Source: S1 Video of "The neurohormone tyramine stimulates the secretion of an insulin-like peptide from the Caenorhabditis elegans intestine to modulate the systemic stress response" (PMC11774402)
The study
The authors ask how tyramine, a neurohormone released during the worm's flight response, acts on the intestine and on insulin signalling, using stress tests, reporter strains and calcium imaging in wild-type and mutant worms.

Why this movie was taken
It is the baseline for the calcium imaging. A wild-type young adult moves freely on an agar plate with food; the caption mentions no added tyramine. The intestine expresses the calcium sensor GCaMP6s from the ges-1 promoter (shown green, brighter when calcium rises), laid over a grey brightfield image. There is one panel. The paper does not say what the compact bright green spot near one end of the worm is. Recordings were made with a 5x objective at 15 frames per second, and those analysed lasted 5 min; the file has about 450 distinct frames, so the real interval between them is not certain. No clock or scale bar is visible in the first and last frames.

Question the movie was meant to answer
Does calcium in the intestine of a freely moving, feeding wild-type worm change over time and, if so, where and when?

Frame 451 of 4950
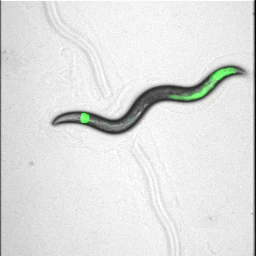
The worm's intestine is a tube of 20 epithelial cells, arranged mostly in pairs, running from the pharynx almost to the tail. It digests bacteria, stores fat and releases hormones, including insulin-like peptides. Other work shows that in feeding worms IP3 receptors release calcium in these cells roughly every 45–50 s. The rise usually starts in the most posterior cells and passes forward through gap junctions, timing the muscle contractions of defecation. Calcium could also promote peptide secretion, which may be why the authors want this baseline before asking how tyramine, released by neurons during flight, acts on the gut.

Here the posterior intestine carries strong GCaMP6s signal, fading near mid-body, while the anterior intestine shows only thin, faint streaks. I take the signal-rich end as the tail because it narrows to a fine, gut-free tip, whereas the opposite end has a clear stretch the length of a pharynx. The calcium-high posterior cells could be starting a forward wave, but a single frame cannot exclude steadily higher calcium or sensor expression there. The compact anterior spot lies near the pharynx–intestine junction; it could be front gut cells or a separate marker, and only its behaviour over time may tell. The body's sinusoidal bends fit normal crawling.

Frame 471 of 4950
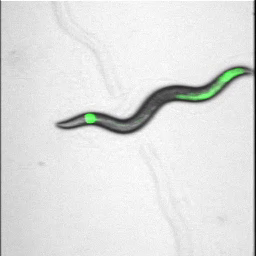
The posterior gut cells hold their high GCaMP6s signal without recruiting cells ahead of them: its front edge stays at the same place along the body, and the compact anterior spot stays equally bright. No calcium wave is visible spreading forward, though the interval is probably only about a second. In other work the defecation wave takes several seconds to rise and cross the gut, so this pause cannot separate a slow onset from steadily high calcium or sensor level. The anterior streaks look fainter, but the image also lost focus, so I do not read that as a calcium fall.

Meanwhile the head swings to one side and back, then straightens, while the body bends barely advance. Relative to marks on the plate, the worm creeps slightly nose-first. Head muscles probably contract alternately in a foraging swing during slow crawling. This supports my earlier head–tail assignment, and nothing here resembles a flight response.

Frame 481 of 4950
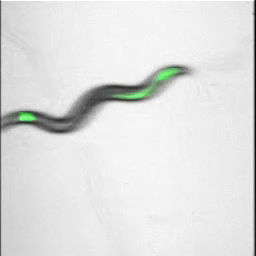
The gut's calcium pattern did not visibly change over this interval, and the worm probably did not crawl any measurable distance. The whole animal jumps headward by about a third of its length with its bends unchanged, and the faint tracks on the agar shift about as far. The plate was therefore most likely moved under the camera, and this is not a burst of flight.

The posterior gut cells keep their strong GCaMP6s signal, with its front edge at the same place along the body, so no wave has recruited the mid-gut. The thinner signal where the tail slopes, the stretched anterior spot and the lost anterior streaks fit smearing during the shift, so I read none of them as calcium changes. The patch persisting between its posterior and anterior parts still fits either a slow rise or steadily high calcium or sensor level. The head tip is now out of view, so foraging cannot be followed.

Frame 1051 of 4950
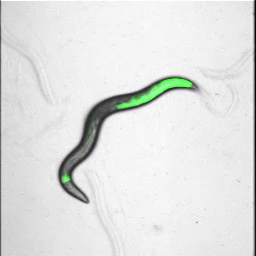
The gut has gone through a calcium rise, the first in these notes, and the posterior cells led it. GCaMP6s signal built up near the rear end for several seconds, then filled the posterior gut's width. Only about a second later did the front gut light up, leaving a short mid-gut gap. Front-gut signal then fell back to thin streaks, while the posterior cells still hold more than their earlier level. Probably IP3 receptors released stored calcium in a defecation-type wave passed forward through gap junctions; the overlay's saturation hides peak height.

The earlier posterior patch now looks like resting calcium or sensor level. The compact spot merged with the front gut during the rise and is now smaller, favouring front gut cells over a separate marker.

The worm shortened by about 7% as the front gut lit, and again some 5 s later. In other work posterior and then anterior body muscles contract about 4.5 s apart in each defecation cycle (PMC4657007); I see no expulsion. The worm also backed up by about half a body length as the posterior signal began to build, and briefly again between the two shortenings. The second backing fits that cycle, which in other work often includes one there. Neither shows whether tyramine was released.

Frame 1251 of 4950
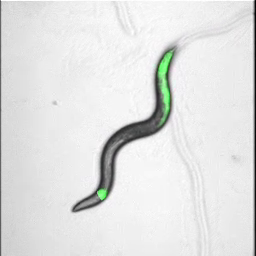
The intestine is settling back from its calcium rise while the worm keeps crawling. The front-gut streaks fade first and are nearly gone early in the interval. The posterior cells lose GCaMP6s signal more slowly: the bright region narrows and dimmer gaps open inside it, while its front edge stays near the same place along the gut. Pumps such as SERCA are probably returning calcium to stores. The posterior lag need not mean slower clearance there, because higher resting signal or sensor level would keep those cells saturated longer, and GCaMP6s itself decays slowly.

The compact spot outlasts the streaks but has its own course: it shrinks to less than half its signal before the rise, then regrows while the posterior cells are still dimming. Head bending alone would not give such a smooth dip. A first gut ring whose calcium falls after the wave and then recovers is the likelier source, and a constant marker is less likely.

Relative to plate tracks, the worm advances nose-first by about half a body length, its head swinging as body bends pass tailward. Calcium therefore falls during ordinary forward crawling, without a visible reversal or flight-like burst.

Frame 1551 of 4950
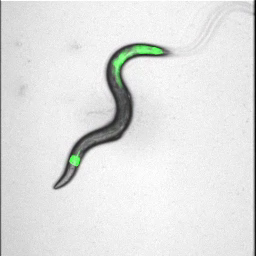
The intestine is mostly resting between calcium rises while the worm crawls on. The posterior cells go on losing GCaMP6s signal slowly for most of the interval, their patch keeping its front edge at about the same place along the gut while its outline varies with each body bend. The patch never disappears, which supports a high resting calcium or sensor level there.

In the last several seconds the posterior cells turn around: signal near the rear end broadens and keeps broadening across several body bends, so body rotation alone is unlikely. This is probably the slow start of another IP3-receptor-driven rise. A short, thin streak also appears just behind the compact spot, but it is small enough for rotation or focus to produce it. The mid-gut stays dim, so no travelling wave is visible. The spot barely changes once it has recovered, which fits a first gut ring back at rest.

Body-wall muscles meanwhile carry the worm nose-first by roughly a body length. After a deep head bend, the body follows the head's path over a mark on the agar, with no visible reversal or flight-like burst.

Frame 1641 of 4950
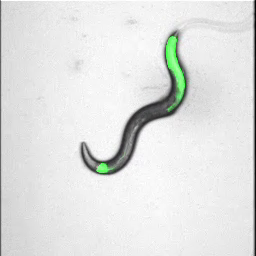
The intestine is building toward a second calcium rise, and the posterior cells again lead. GCaMP6s signal first fills the gut's width near the rear end. It then closes the dim gaps further forward, until a nearly continuous band reaches slightly beyond its earlier front edge. Only toward the end does a thin thread reappear along the front gut, while the mid-gut stays mostly dim. Probably IP3 receptors are releasing stored calcium in the posterior cells first, as in other work on the defecation cycle. A forward wave through gap junctions is plausible, but I cannot see one crossing the mid-gut, where sensor signal may fall below the display threshold.

The short front streak I noted earlier disappeared while the rear-end broadening continued, so only the broadening marked the onset. The compact spot's wedge shape may just reflect the bend there.

Body-wall muscles keep driving the worm nose-first, about a quarter body length at the tail, into a deep head bend. The build-up therefore proceeds during ordinary crawling, with no visible posterior contraction yet.

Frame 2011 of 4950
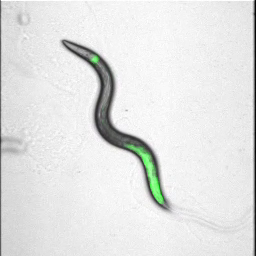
The intestine completes its second calcium rise and recovers. After the posterior cells led, the front gut brightens broadly just behind the pharynx within about a second, and a thin thread nearly joins it to the posterior band. That order supports a forward wave, probably IP3-driven release passed through gap junctions, though the mid-gut stays too dim to follow a front. Front-gut signal then drops quickly to a streak and slowly fades, while the posterior cells dim later, with gaps reopening toward mid-gut. This repeats the first rise's recovery. If the images run at the recording's 15 per second, the two waves are 54 s apart, within the 50–60 s defecation period reported elsewhere (PMC4657007).

The compact spot merges with the lit front gut, then shrinks as it fades, again favouring a calcium-responsive first gut ring.

As the front gut lights, the worm shortens by about 7% for a second or two, which fits a posterior body contraction timed by the wave; I cannot confirm expulsion. A quick forward spurt follows, and the worm turns through a deep bend and crawls on nose-first, without visible reversal.

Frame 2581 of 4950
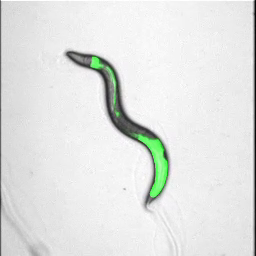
The intestine rests, then runs through a third calcium rise, and is already past its peak. The posterior cells first go on losing GCaMP6s signal, shrinking to a thin, patchy band. Signal then broadens near the rear end for several seconds and fills the posterior gut's width while the front gut stays mostly dark. About a second later the front gut lights broadly from the pharynx to mid-body. By now it has already thinned to a thread, while the posterior band stays full. This repeated order strengthens the case for IP3-driven release starting posteriorly and spreading forward. At 15 images per second this wave follows the last by about 56 s.

The compact spot regrew while the posterior cells were still dimming, as a first gut ring recovering from a post-wave dip would.

The worm shortened by about 5% as the front gut lit and is shortening again now, probably posterior and then anterior body contractions, with a slight backing between them. Early in the interval it also backed up twice, by about a quarter and a third of a body length, then bent its head deeply and crawled off on a new course. Neither early reversal was accompanied by a gut rise.

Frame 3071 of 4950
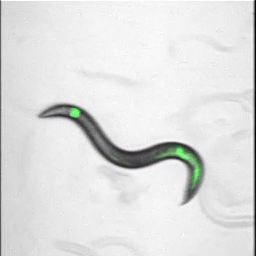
The intestine completes its third calcium rise and returns toward rest. The front gut drops quickly from a thinning band to broken threads and then darkens. The posterior cells lose GCaMP6s signal more slowly, narrowing to a thin, patchy strip, so the uneven recovery repeats. Reuptake into stores is the likely cause, and slightly soft focus may exaggerate the final dimness.

The compact spot shrinks as the front gut fades, while the worm is still in focus, then enlarges again as posterior signal keeps falling. This repeated dip and recovery favours a calcium-responsive first gut ring over a constant marker. The body lengthens again after the peak, consistent with relaxation after the body contractions.

The worm first crawls nose-first for most of the interval. In the last two seconds head and tail both move tailward relative to plate marks, by about 0.4 body length: a reversal. In other work tyramine acts in escape reversals, but nothing here shows its release, and no gut calcium rise accompanies this one.

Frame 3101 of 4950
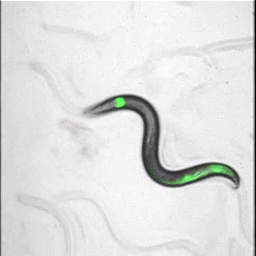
The worm's locomotor circuit carries the short reversal on into a longer one: head and tail both travel tailward past plate marks by about another 0.4 body length, and a fresh track appears ahead of the retreating nose. In other work, reversal command interneurons such as AVA drive A-type motor neurons, so body-wall muscle bends pass from tail to head. That is probably happening here, though the trigger is not visible. RIM neurons, the main tyramine source, are also linked to reversals, but this movie cannot show whether they release it.

The intestine does not respond visibly. Its front stays essentially dark, the compact spot barely changes, and posterior GCaMP6s signal remains patchy with the mid-gut dim. The posterior strip first looks wider as focus returns, so my earlier final dimness was partly optical, not continued calcium loss. If the file spans 5 min, this interval lasts only about 2 s, too short to exclude a slower hormonal effect on the gut.

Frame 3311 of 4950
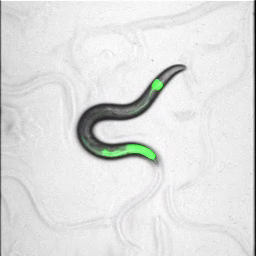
The intestine begins building toward a fourth calcium rise, led again by the most posterior cells. GCaMP6s signal gathers near the rear end, then fills the gut's width there, while the part just ahead stays patchy and the mid-gut dim. This again fits IP3-driven release starting posteriorly. The wave itself has not yet swept forward. At 15 images per second, about 54 s have passed since the third wave lit the front gut, already close to the earlier spacing. The long reversal therefore did not bring the next wave forward, though one cycle cannot rule out a small tyramine effect.

A faint front thread returned before the posterior filled. It stays thin and such threads have misled me before, so I do not read it as front cells leading. The compact spot stays bright and now tapers into the thread.

The locomotor circuit first extends the reversal, then switches to forward crawling, with one brief backing. Through a deep head bend, the worm leaves heading almost opposite to its earlier course. In other work, long reversals often end in such reorientations, and escape is one context. No trigger is visible here, and the pace then looks ordinary.

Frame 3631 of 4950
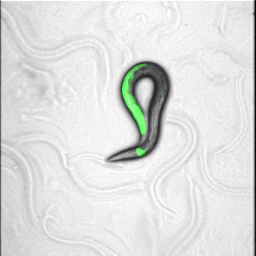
The intestine completes its fourth calcium rise, and the locomotor circuit reverses while it is at its peak. The posterior cells fill with GCaMP6s signal while the front gut stays nearly dark. About a second later the front gut brightens broadly and only a short mid-gut gap remains, again fitting a forward IP3-driven wave. At 15 images per second it follows the third by about 61 s. The worm shortens by about 5% as the front gut lights and again some 5 s later, probably posterior and then anterior body contractions; I see no expulsion.

Between the two shortenings the worm backs up by over half a body length. In other work worms often back up just there in the defecation cycle, apparently prompted by the gut's calcium (PMC4657007), so the gut may have helped time this reversal. A few seconds later the head curls past its own tail and leads off almost opposite to its former course: an omega turn. Tyramine promotes long reversals and shapes omega turns during escape (PMC3614513), but no trigger or release is visible here.

The front gut fades quickly, the compact spot shrinks, and the posterior cells narrow later, much as after earlier rises. The turn therefore has no obvious effect on gut calcium, though saturation could hide a small one.

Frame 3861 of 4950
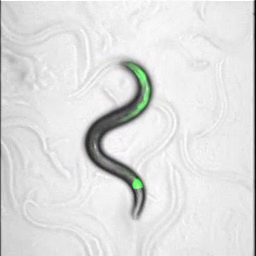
The intestine keeps recovering from its fourth calcium rise while the locomotor circuit makes another short reversal. The posterior cells lose GCaMP6s signal gradually: the full-width band narrows to a patchy strip, and the mid-gut and front gut stay mostly dim. Calcium reuptake and slow sensor decay probably both contribute. The compact spot shrinks further until about mid-interval, then grows as the posterior dims, repeating the post-wave dip and recovery expected of a calcium-responsive first gut ring, although head posture may add to its changing size.

The worm first leaves its omega turn nose-first, then backs up by about a quarter body length, its tail moving off the loop it had just laid down. Forward crawling then resumes on a new heading. No trigger or tyramine release is visible, and the reversal may be spontaneous. Gut calcium continues its usual fall without an obvious break, so a slower hormonal effect would have to be judged from the timing of the next rise.

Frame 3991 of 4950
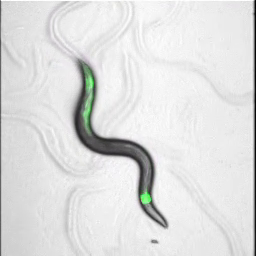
The intestine remains in its resting phase while the locomotor circuit returns to sustained forward crawling. The posterior cells lose a little more GCaMP6s signal: their strip becomes paler and patchier, with its front edge staying near the same place along the gut, while the mid-gut remains dark. The faint streak behind the compact spot disappears early and does not return. Reuptake into stores and slow sensor decay probably continue. The spot keeps roughly the same size as the head swings, consistent with a recovered first gut ring.

Body bends pass tailward and carry the worm nose-first by well over half a body length, its tail following the track laid by the body; no further reversal is visible.

At 15 images per second, about 39 s have passed since the fourth wave lit the front gut. Earlier waves came 54–61 s apart, so a fifth is not yet due and its absence does not show that the recent reversals delayed the rhythm.

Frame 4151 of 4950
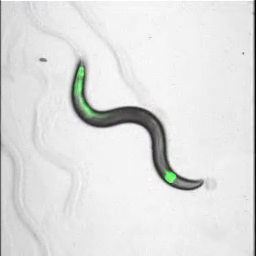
The intestine reaches its lowest resting signal and then shows the first hint of a fifth calcium rise, again in its most posterior cells. For most of the interval their GCaMP6s signal stays in a narrow, patchy strip, paler than before earlier rises. By the end it thickens slightly close to the rear end, but it does not yet fill the gut's width, and the mid-gut and front gut stay dark. IP3-driven release beginning posteriorly could explain this, although a change this small could also come from posture. A brief edge streak behind the compact spot appears at a sharp neck bend and is probably postural; the spot itself barely changes.

At 15 images per second, about 50 s have passed since the fourth wave lit the front gut, and earlier waves came 54–61 s apart. A forward wave is therefore not yet overdue, and nothing so far shows that the reversals and omega turn changed the rhythm.

Body-wall muscles meanwhile drive about one body length of forward crawling, without a visible reversal, so the gut rests through ordinary locomotion.

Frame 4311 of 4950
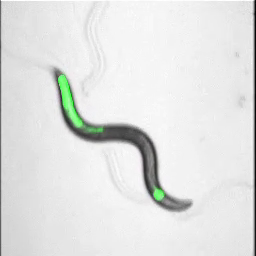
The fifth calcium rise is developing in the intestine, still confined to its posterior half. GCaMP6s signal broadens gradually near the rear end and fills the gut's width there, then spreads forward until the posterior cells form one nearly solid band, a build-up lasting about 10 s at 15 images per second. Late on, a narrow strip extends ahead of the band, past the usual resting front edge. IP3-driven release passing forward through gap junctions is likely. The strip ends abruptly at a similar body position in the last two views, perhaps at a boundary between gut cells, though the overlay's cutoff could produce that edge.

The front gut remains dark and the compact spot barely changes, so this rise has not visibly reached the front. About 61 s have now passed since the fourth wave lit the front gut, as long as the longest gap so far.

Body-wall muscles meanwhile drive well over a body length of forward crawling, without a visible reversal. A posterior contraction is not evident yet.

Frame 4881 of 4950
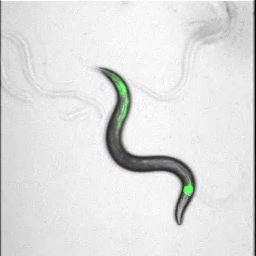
The intestine completes its fifth calcium rise and returns to rest. From the posterior band, high GCaMP6s signal extends forward to mid-body and the front gut lights broadly within about a second, leaving a short mid-gut gap. The order again fits an IP3-driven forward wave. The worm shortens by about 4% near the peak and again some 6 s later, probably posterior and then anterior body contractions. Front-gut signal then drops quickly to a thread and goes dark, while the posterior cells narrow slowly to a patchy strip. The compact spot merges, shrinks and regrows as before, supporting a calcium-responsive first gut ring.

Relative to plate tracks, the worm crawls forward, backs up slightly, advances again, then reverses by most of a body length before turning forward at the end. These reversals come long after the wave and do not visibly interrupt recovery; tyramine release cannot be seen.

Gut calcium therefore changes rhythmically in this undisturbed worm: five waves led by the posterior cells, 54–62 s apart at 15 images per second, each gap slightly longer than the last. One animal and a saturated overlay cannot give amplitudes or exclude subtle hormonal effects.

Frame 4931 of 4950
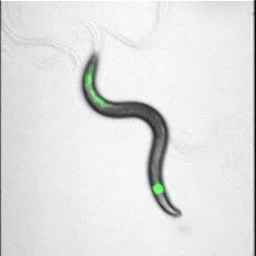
The intestine is still resting after its fifth rise while the locomotor circuit keeps up the forward crawl that followed the last reversal. Relative to plate tracks, head and tail both move nose-first by about a fifth of a body length; body bends pass tailward and a fresh track lengthens behind the tail. In other work forward movement like this reflects forward command interneurons and B-type motor neurons prevailing over the reversal circuit.

The posterior cells keep a narrow, patchy GCaMP6s strip, slightly paler, with its front edge near the usual place. They do not visibly broaden near the rear end, the earliest sign of the previous rises. The front gut stays dark; the compact spot looks rounder as its short taper goes, probably because the neck straightens.

At 15 images per second, about 39 s have passed since the fifth wave lit the front gut. A sixth is not due for another 15–20 s, so its absence does not show that the recent reversal or tyramine delayed the rhythm.

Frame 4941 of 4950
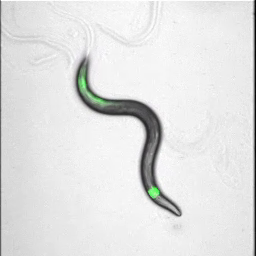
The intestine remains at rest and shows no sign of a sixth calcium rise. The posterior cells keep their narrow, patchy GCaMP6s strip along the inside of the bend, without filling the gut's width near the rear end, where earlier rises began. The mid-gut and front gut stay dark. The strip's faint forward fringe and the slightly squarer compact spot are too small to separate from sharper focus and the changed neck bend.

The locomotor circuit continues the forward crawl: relative to plate marks, nose and tail both creep nose-first by only a few percent of a body length. Head and neck muscles meanwhile straighten the curled head tip and bend the neck near the spot, probably as part of a foraging swing.

At 15 images per second, this step lasts about 0.7 s and ends 40 s after the fifth wave lit the front gut, well short of the 54–62 s between earlier waves. The movie is nearly over, so it cannot show whether the recent reversal shifts the next rise.

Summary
The intestinal epithelium of this crawling worm ran five calcium waves and recovered after each, while body-wall muscles mostly drove forward movement. If the images after the title card run at the recording's 15 per second (5 min in all), the front gut lit at about 26, 80, 136, 197 and 259 s (frames 847, 1657, 2494, 3403, 4339). Each time the most posterior cells brightened first, building up over several seconds, and the front gut followed within about a second of their final jump. This fits IP3-receptor release passing forward through gap junctions, known from other work on defecation, but a mid-gut gap stayed too dim to follow a front. Front-gut GCaMP6s signal then fell within a few seconds, whereas the posterior cells narrowed slowly to a patchy strip, probably through reuptake into stores and slow sensor decay. The worm shortened by about 4–8% as the front gut lit, usually with a second dip 5–6 s later, as expected of posterior and then anterior body contractions; I saw no expulsion. Reversals were frequent, and one omega turn followed the fourth wave; none brought an obvious gut response.

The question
Yes: intestinal calcium changes over time, and the movie answers clearly when and where. Five waves came 54, 56, 61 and 62 s apart, close to the 50–60 s defecation period reported elsewhere (PMC4657007). Frames 775–847, 1531–1657, 2368–2494, 3277–3403 and 4150–4339 show posterior cells leading; frames 847–1051, 1657–2011, 2494–3043, 3403–3631 and 4339–4881 show the front-gut rise and recovery. Frames 3991 and 4941 show rest. The overlay's saturation and cutoff hide amplitudes and mid-gut propagation, and steady posterior signal may reflect sensor level. One worm gives no variability.

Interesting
1. The compact spot at the pharynx–intestine junction merged with the lit front gut, fell to about half its resting signal or less after each wave, and regrew while posterior cells still dimmed. In the paper's tyramine video a spot at the same place lights and fades, and in the *itr-1* video none is visible. It is probably the four-cell first gut ring, which other work describes as a source of the insulin antagonist INS-7 (PMC12621888). Fairly sure. Image the ring in an immobilised worm with a calcium-insensitive red reference.

2. In three of five cycles the worm backed up between its two body shortenings, from slightly (frames 856–892, 2548–2593) to over half a body length (3439–3493). Other work finds such backing in about half of cycles, apparently prompted by the gut wave. Some reversals here may therefore follow the gut rather than act on it. Moderate confidence. Compare reversal timing in wild-type, *inx-16* and *tdc-1* worms, which lack intestinal coupling and tyramine respectively.

3. The lowest posterior resting signal roughly halved between the trough before the second wave (near frame 1470) and that before the fifth (near 4060), while front-gut peaks stayed alike and waves grew further apart. Resting calcium may have drifted down as the rhythm slowed; focus, bleaching or overlay scaling could also contribute. Low confidence. Measure unsaturated ratios against the same reference, varying illumination.

